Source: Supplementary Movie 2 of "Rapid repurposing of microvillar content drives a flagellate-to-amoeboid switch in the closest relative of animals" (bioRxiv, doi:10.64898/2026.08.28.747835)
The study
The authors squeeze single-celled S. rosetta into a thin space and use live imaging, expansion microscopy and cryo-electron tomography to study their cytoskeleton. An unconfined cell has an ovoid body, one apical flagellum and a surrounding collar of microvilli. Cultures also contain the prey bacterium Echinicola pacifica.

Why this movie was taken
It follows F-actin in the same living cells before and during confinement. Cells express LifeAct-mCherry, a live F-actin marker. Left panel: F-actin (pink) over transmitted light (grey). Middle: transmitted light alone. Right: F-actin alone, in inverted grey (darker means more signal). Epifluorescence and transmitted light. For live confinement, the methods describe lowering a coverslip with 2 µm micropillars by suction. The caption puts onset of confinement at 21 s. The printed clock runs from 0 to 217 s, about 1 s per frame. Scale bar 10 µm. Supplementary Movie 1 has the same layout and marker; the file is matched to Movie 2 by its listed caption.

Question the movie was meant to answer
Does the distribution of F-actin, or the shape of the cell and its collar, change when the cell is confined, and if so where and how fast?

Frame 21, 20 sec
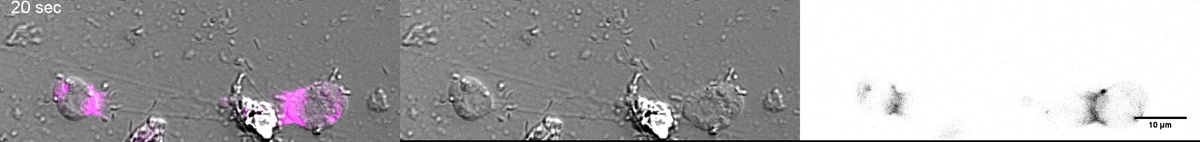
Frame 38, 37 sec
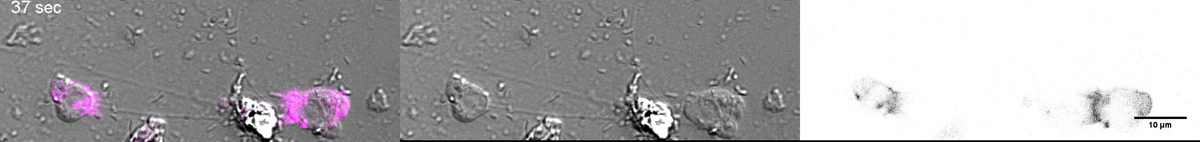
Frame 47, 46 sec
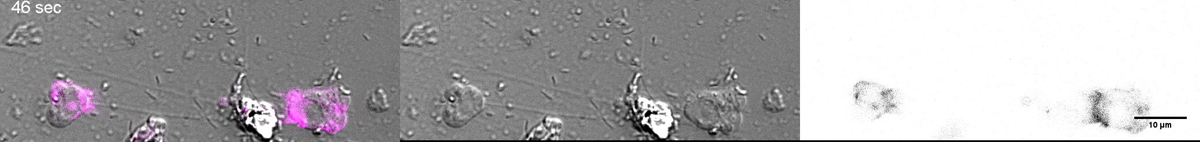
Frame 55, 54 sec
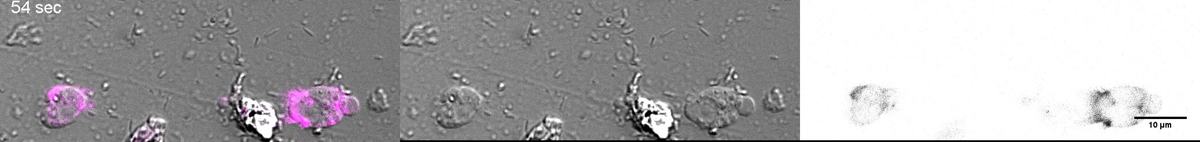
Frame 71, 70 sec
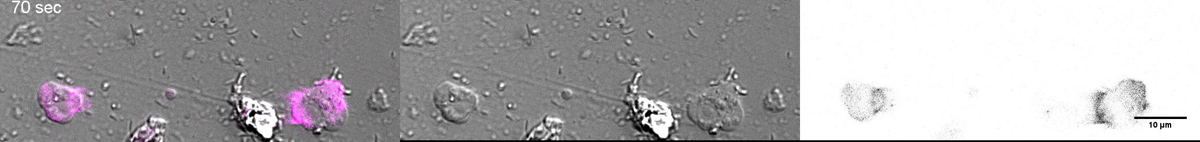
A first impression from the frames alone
The flagellum-like line shortens from its far end and vanishes in about 5 s, leaving beads on its track. Seen (notes): a straight line about 25 µm long at 45 s is about 13 µm at 48 s and 4 µm at 49 s, and is gone by 51 s, with tiny beads along its former track. Inference: this rate is much faster than expected for ordinary tubulin loss from an axoneme tip. Membrane vesiculation or pearling, reeling of an intact axoneme into the body, or collapse of a thin membrane tether are better candidates. Static straight marks on the glass nearby make the line's identity less certain.

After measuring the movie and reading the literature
One squeezed cell's flagellum-like line crumbles into beads
In one squashed choanoflagellate, a 25-micrometre line that is probably its flagellum vanished from the tip inward in about four seconds, and small drifting beads appeared along its track; two other squashed cells kept their lines much longer.

The decisive tests could not be run: this movie has no tubulin or membrane label, and one frame per second is slow for the event. What follows is one event in one of three confined cells that could be followed.

When S. rosetta is squeezed it becomes amoeboid and loses its flagellum, a loss the authors call retraction. In Movie 2 a single line about 25 µm long extends from the collar end of the smaller cell to a debris clump. It is stable for some 26 frames. Subtracting later frames from earlier ones isolates it and removes the static scratches nearby; drift is negligible. It carries no detectable LifeAct, and a thread leaves the same pole before the squeeze. I infer that it is the flagellum; a membrane tether is not excluded.

Between clock 45 and 50 s it is lost from its far end: about 26, 23, 14, 12 and 5 µm in successive frames, then a row of dots. The stub stays straight and swings when its far end is freed. Dots near the track number 0-2 in the eight frames before, 3-7 in frames 48-54 and 0-3 afterwards, with no rise in a control area. Against this, the same count reached 3 in frames 24-39, and two earlier counters gave no rise or a noisy one. The last segment, still attached at frame 50, is replaced by dots at 51. This favours break-up in place over reeling-in, but a bead at the stub tip also resembles the bulge on a Naegleria flagellum retracting under a coverslip.

The other two cells speak against generality. In Movie 1, same marker and method, a flagellum-like line lasts ~200 s of confinement, and the larger cell in Movie 2 keeps its probable flagellum to about frame 190. Neither confinement nor illumination alone is therefore sufficient; the trigger is untested.

The paper reports flagellar loss after a few minutes, draws it gone by about one minute, and labels one still present at 01:04; I found no account of how it goes. In Fig S3B a transition cell without flagellum has two free tubulin blobs outside and no evident internal axoneme, compatible but again one cell. The nearest known work, the 2021 eLife paper, reports retraction within 500 s. Naegleria fragments axonemes inside the cell; mammalian cilia are mostly shed whole, and fragmentation of kidney cilia is on record. New here is only the tip-first, seconds-long break-up with external beads in this cell.

Next: tubulin plus membrane at 20 or more frames per second, low light, many cells.

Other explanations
1. Retraction of an axoneme into the body, with some membrane shed as beads (~15%). For: authors' term; the Naegleria tip bulge. Against: dots replace the proximal segment in place; no coil noticed. Speed alone does not exclude it.
2. Collapse and pearling of a bare membrane tether or microvillus-derived tube (~15%). For: pearling is typical of bare tubes (established knowledge); taut, ends at debris. Against: stub stays straight with a free end; a pre-squeeze thread at this pole.
3. Whole or basal shedding (~5%). Against: loss is distal first while the base stays attached.
4. Line leaving focus (~5%), or bacterial filament/glass mark (~5%). Against: static scratches stay sharp; marks do not vanish. Unresolved remainder ~5%.
Trigger, a separate question: confinement, calcium, light damage or mechanical injury are all untested. Light alone is insufficient in 2 of 3 cells imaged alike, and so is confinement alone. A bacterium crosses the line near its end at frame 47, one frame before the large loss; chance is likely, but contact is not excluded.

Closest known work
Nearest: PMC7895527 (opened by keyword): same species, same 2 µm confinement; most cells retract the flagellum within 500 s and regrow it; described as retraction; blebs can be shed. Left as new: the tip-first loss in ~4 s with external beads, in one cell. Its videos were not viewed.
PMC11772885 (opened by keyword): Naegleria flagella fold on and fuse within milliseconds, no shedding in 30 cells; axonemes are fragmented by spastin INSIDE the cell; one flagellum retracts under coverslip pressure with a bulge at its end. Differs: pieces here appear outside.
PMC6699714 (opened by keyword): mammalian primary cilia mostly shed whole; cites Chlamydomonas resorption at 0.3-0.7 µm/min, hundreds of times slower; its reference list includes cisplatin-induced fragmentation of kidney cilia, so ciliary fragmentation as such is not new.
PMC3554728 (abstract only): slow vesicle release from Chlamydomonas flagellar tips. PMC4490561 (abstract only): beads-on-a-string protrusions of apoptotic monocytes.

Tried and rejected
A fixed-path kymograph made the loss look simultaneous at frame 48 because the freed stub swings off the old path; replaced by a pivoting-line fit. Bead counter 1: no rise, contaminated by debris and line fragments. Counter 2: noisy rise. Counter 3: clear but modest rise, post hoc. A ~2.5 µm sphere appearing at frame 67, pink in the overlay, was considered as a swollen flagellum of the larger cell; rejected because that cell's line persists for >100 frames; its origin is unknown. Not attempted: bead volume budget (near the resolution limit) and a systematic search for an internal coil.

